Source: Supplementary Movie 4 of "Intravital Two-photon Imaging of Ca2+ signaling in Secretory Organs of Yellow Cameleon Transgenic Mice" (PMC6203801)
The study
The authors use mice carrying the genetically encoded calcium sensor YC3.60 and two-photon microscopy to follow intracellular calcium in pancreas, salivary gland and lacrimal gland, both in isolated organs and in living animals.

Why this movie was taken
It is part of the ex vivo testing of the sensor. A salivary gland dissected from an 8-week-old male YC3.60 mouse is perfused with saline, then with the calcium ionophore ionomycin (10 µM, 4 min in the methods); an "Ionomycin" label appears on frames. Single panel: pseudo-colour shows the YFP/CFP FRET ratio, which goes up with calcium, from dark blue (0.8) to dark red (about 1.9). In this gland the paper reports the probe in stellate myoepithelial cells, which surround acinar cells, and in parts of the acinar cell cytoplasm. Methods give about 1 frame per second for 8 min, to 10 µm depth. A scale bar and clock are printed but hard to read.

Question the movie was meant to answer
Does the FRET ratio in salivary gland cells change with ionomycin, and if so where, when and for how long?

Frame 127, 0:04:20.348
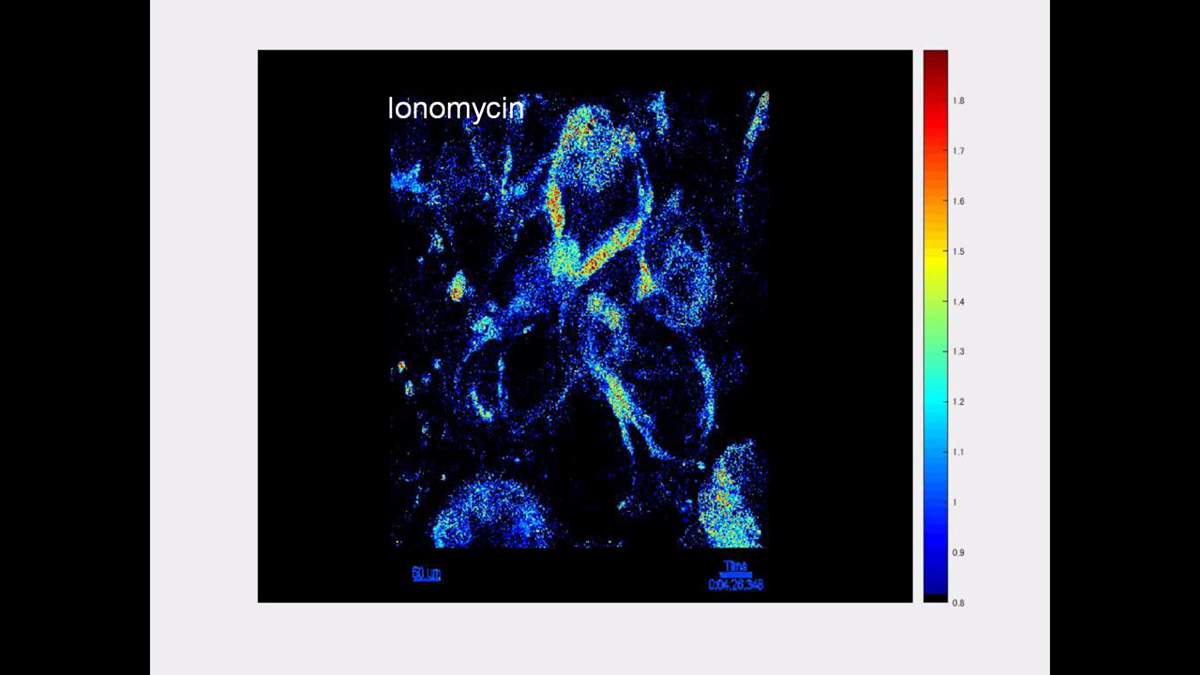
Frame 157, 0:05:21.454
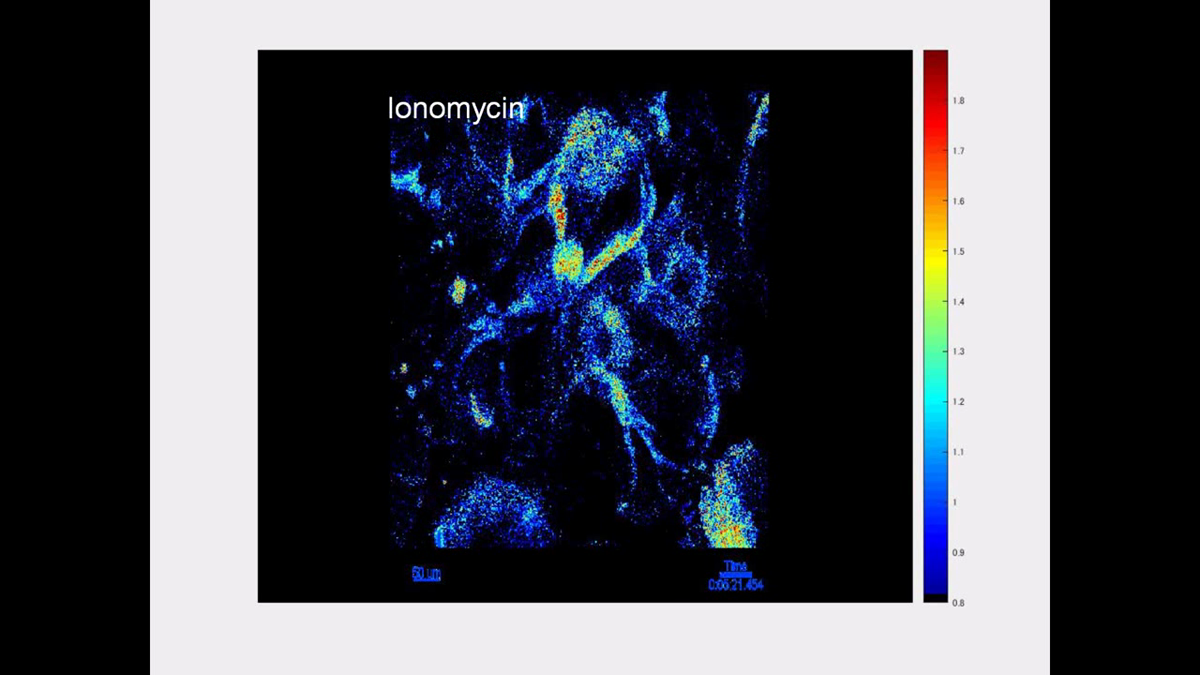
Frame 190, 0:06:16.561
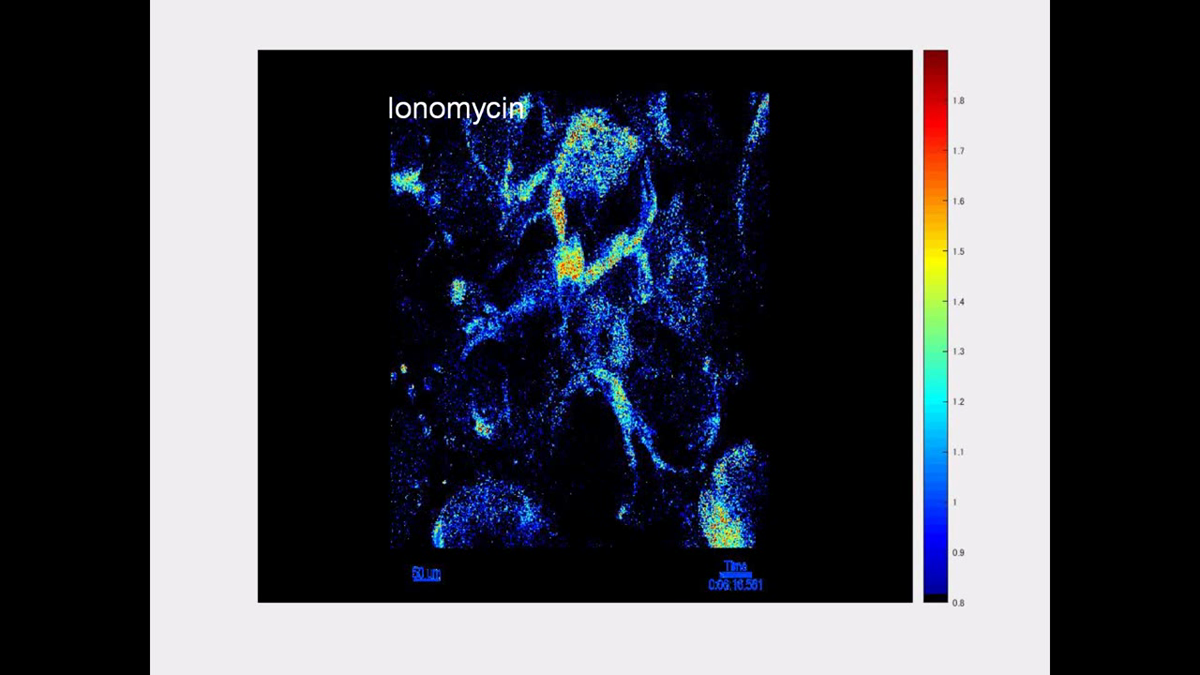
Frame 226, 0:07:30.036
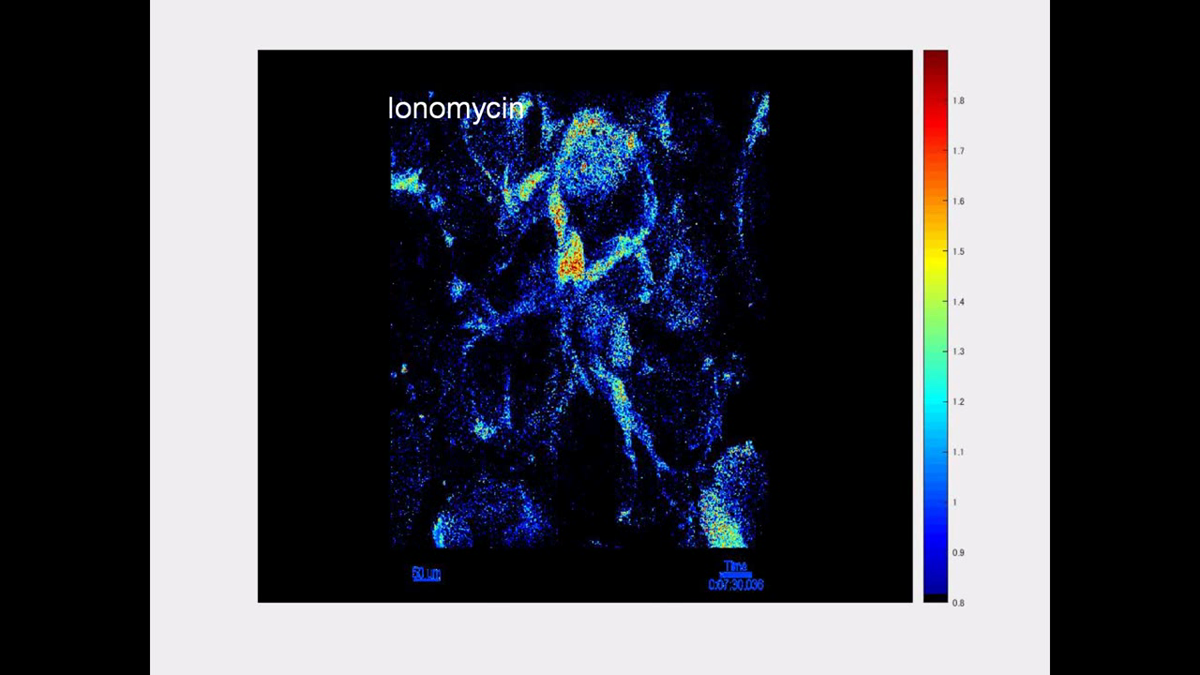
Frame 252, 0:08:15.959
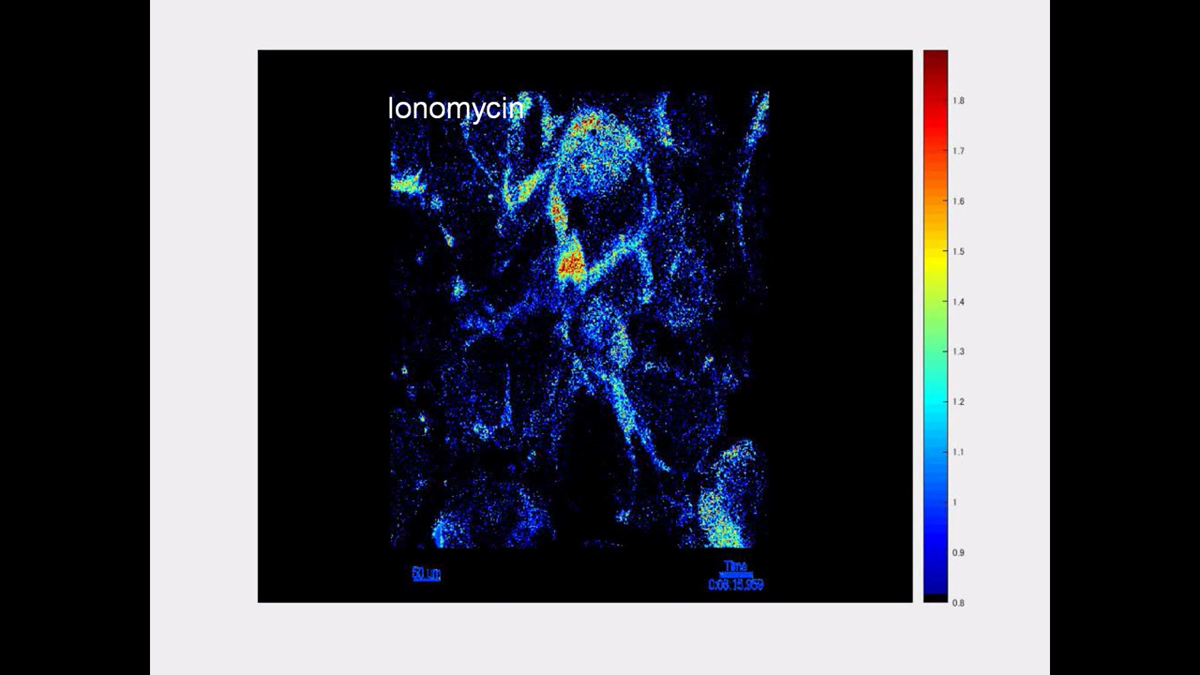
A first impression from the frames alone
Sharp calcium boundaries suggest that the apparent single stellate cell is several cells or isolated compartments. Frames: a narrow notch separates body and diagonal arm in many frames, and the ratio steps abruptly at the body's lower edge. The broad sheet leading to the left branch point stays near 0.9-1.1 although one end meets a very high body and the other end had responded early. Knowledge: calcium diffuses in continuous cytoplasm over minutes, though buffering and pumps limit its reach. Inference: separate overlapping cells abutting here would explain both the staggered timing and the non-responding bridge more simply than one cell.

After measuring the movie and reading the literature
Apparent star-shaped gland cell may be several cells
In one mouse salivary gland given a calcium-raising drug, what looks like the body of a single star-shaped cell responds about a minute and a half after the two arms it seems to carry, so it may well be a separate cell lying against or over them, although no membrane stain shows this.

The test that would settle this, whether hub, arms and sheet share one membrane or cytoplasm, cannot be run on this movie: there is no membrane label, tracer, z-series or separate colour channel. What follows concerns one hub, two arms and one sheet in one salivary gland.

Myoepithelial cells are star-shaped contractile cells that clasp acini. The first reader saw sharp calcium boundaries inside one apparent star and proposed several cells or isolated compartments.

The notch is there: in 23 of 23 late five-frame bins on a straight path and 22 of 23 on a ridge path. But a null test speaks against using it as a border. Positions inside supposedly continuous salivary arms pass the same threshold in 11 of 23 bins each, and lacrimal structures in 11, 18 and 20 of 23. The upper arm also has a trough at the hub, 22 of 23. The hub's lower edge is abrupt, 11-12 pixels, yet no sharper than ordinary edges (5-14 pixels). The sheet beside the hub stays at 0.95-1.00 and is lit; farther left it rises modestly to about 1.1.

Timing is the better evidence. Both arms reach half-rise at 171-176 s, the hub at 266 s. The order holds over three window sizes; with a fixed +0.15 threshold the lag is nearer 50 s. The hub begins below both arms (0.99 against 1.20-1.24) and ends above them (1.55 against 1.24-1.39). A fixed offset cannot reverse sign, and passive spread from the arms cannot overshoot them. The paper's 'Before' panel already shows the hub as a distinct disc.

The lacrimal movie gives mixed controls. One visibly continuous cell has an internal lag of only 4-10 frames, while another continuous-looking structure keeps a long gradient. One low patch beside a star cell never rises.

Separate cells that abut or overlap in a 10 µm reconstructed stack remain the simplest account, about 60%. One compartmentalised cell (20%), depth change (15%) and display artefact (5%) remain. The hub shrinks as tissue moves, so depth change probably contributes. Cell number and mechanism are untested.

The paper does not enlarge or plot the hub, and I found no discussion of it. Non-simultaneous myoepithelial responses are known in sweat gland. The finding is mainly a caution against reading a projected star as one cell.

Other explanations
A. One cell with slow or isolated compartments (a thick hub taking up calcium late by its own membrane, pumps holding the sheet low). About 20%. For: both arms touch the hub; lacrimal LR gradient; thin necks alone give troughs. Against: step before drug, sign reversal needing a separate source or sink in each part, fast equalisation in 1 lacrimal cell.
B. Depth change or contraction bringing another structure into the projected slab. About 15% as the whole cause, and a likely contributor. For: hub shrinks, a nub appears at about f190, left acinus fades. Against: hub lit from frame 1, smooth rise, drift only 2-3 px.
C. Display or background artefact (ratio floor, compression, unsubtracted background). About 5% for the main hub-arm difference, but likely to contribute to notch depth and to the low sheet, where a small rise could be hidden. Cannot give the sign reversal.

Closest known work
PMC6203801 (opened, source): same field; stellate cells, discontinuous network in lacrimal gland. Nearest. Left as new: only the late hub, its sign reversal and the low sheet in this one salivary field.
PMC10657463 (opened): human sweat gland myoepithelial cells do not all contract at once; gap junctions help propagation. Same: staggering between cells. Differs: contraction, cholinergic drug, tissue.
PMC9505306 (opened): connexins in human salivary myoepithelial cells, so coupling is possible; no calcium imaging.
PMC8458779, PMC8626846 (opened for passages): cultured lacrimal myoepithelial cells; no staggered ionomycin result in the passages read.
PMC12204480, PMC5330534 (not opened, abstracts): astrocyte compartments, analogy for rival A only.

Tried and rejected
Notch as proof of a cell border: rejected after the null test (late nulls 11/23 and 11/23 in salivary arms; 11/23, 18/23, 20/23 in lacrimal structures). 'No trough at the upper arm': withdrawn, 22/23. Fixed background offset: rejected by sign reversal. Sheet simply masked black: rejected, 76-99% lit. Sheet wholly non-responding: not upheld. Edge sharpness as proof of a membrane: rejected, edges 8-12 px fall within the 5-14 px of ordinary edges. Diffusion-time estimate dropped, scale bar unreliable. Top acinus gave no 3-SD onset, so was not a timing reference. Straight untracked lines in movie 5 left the cell and gave false dips, so those profiles were replaced by ridge paths, which can still drift.

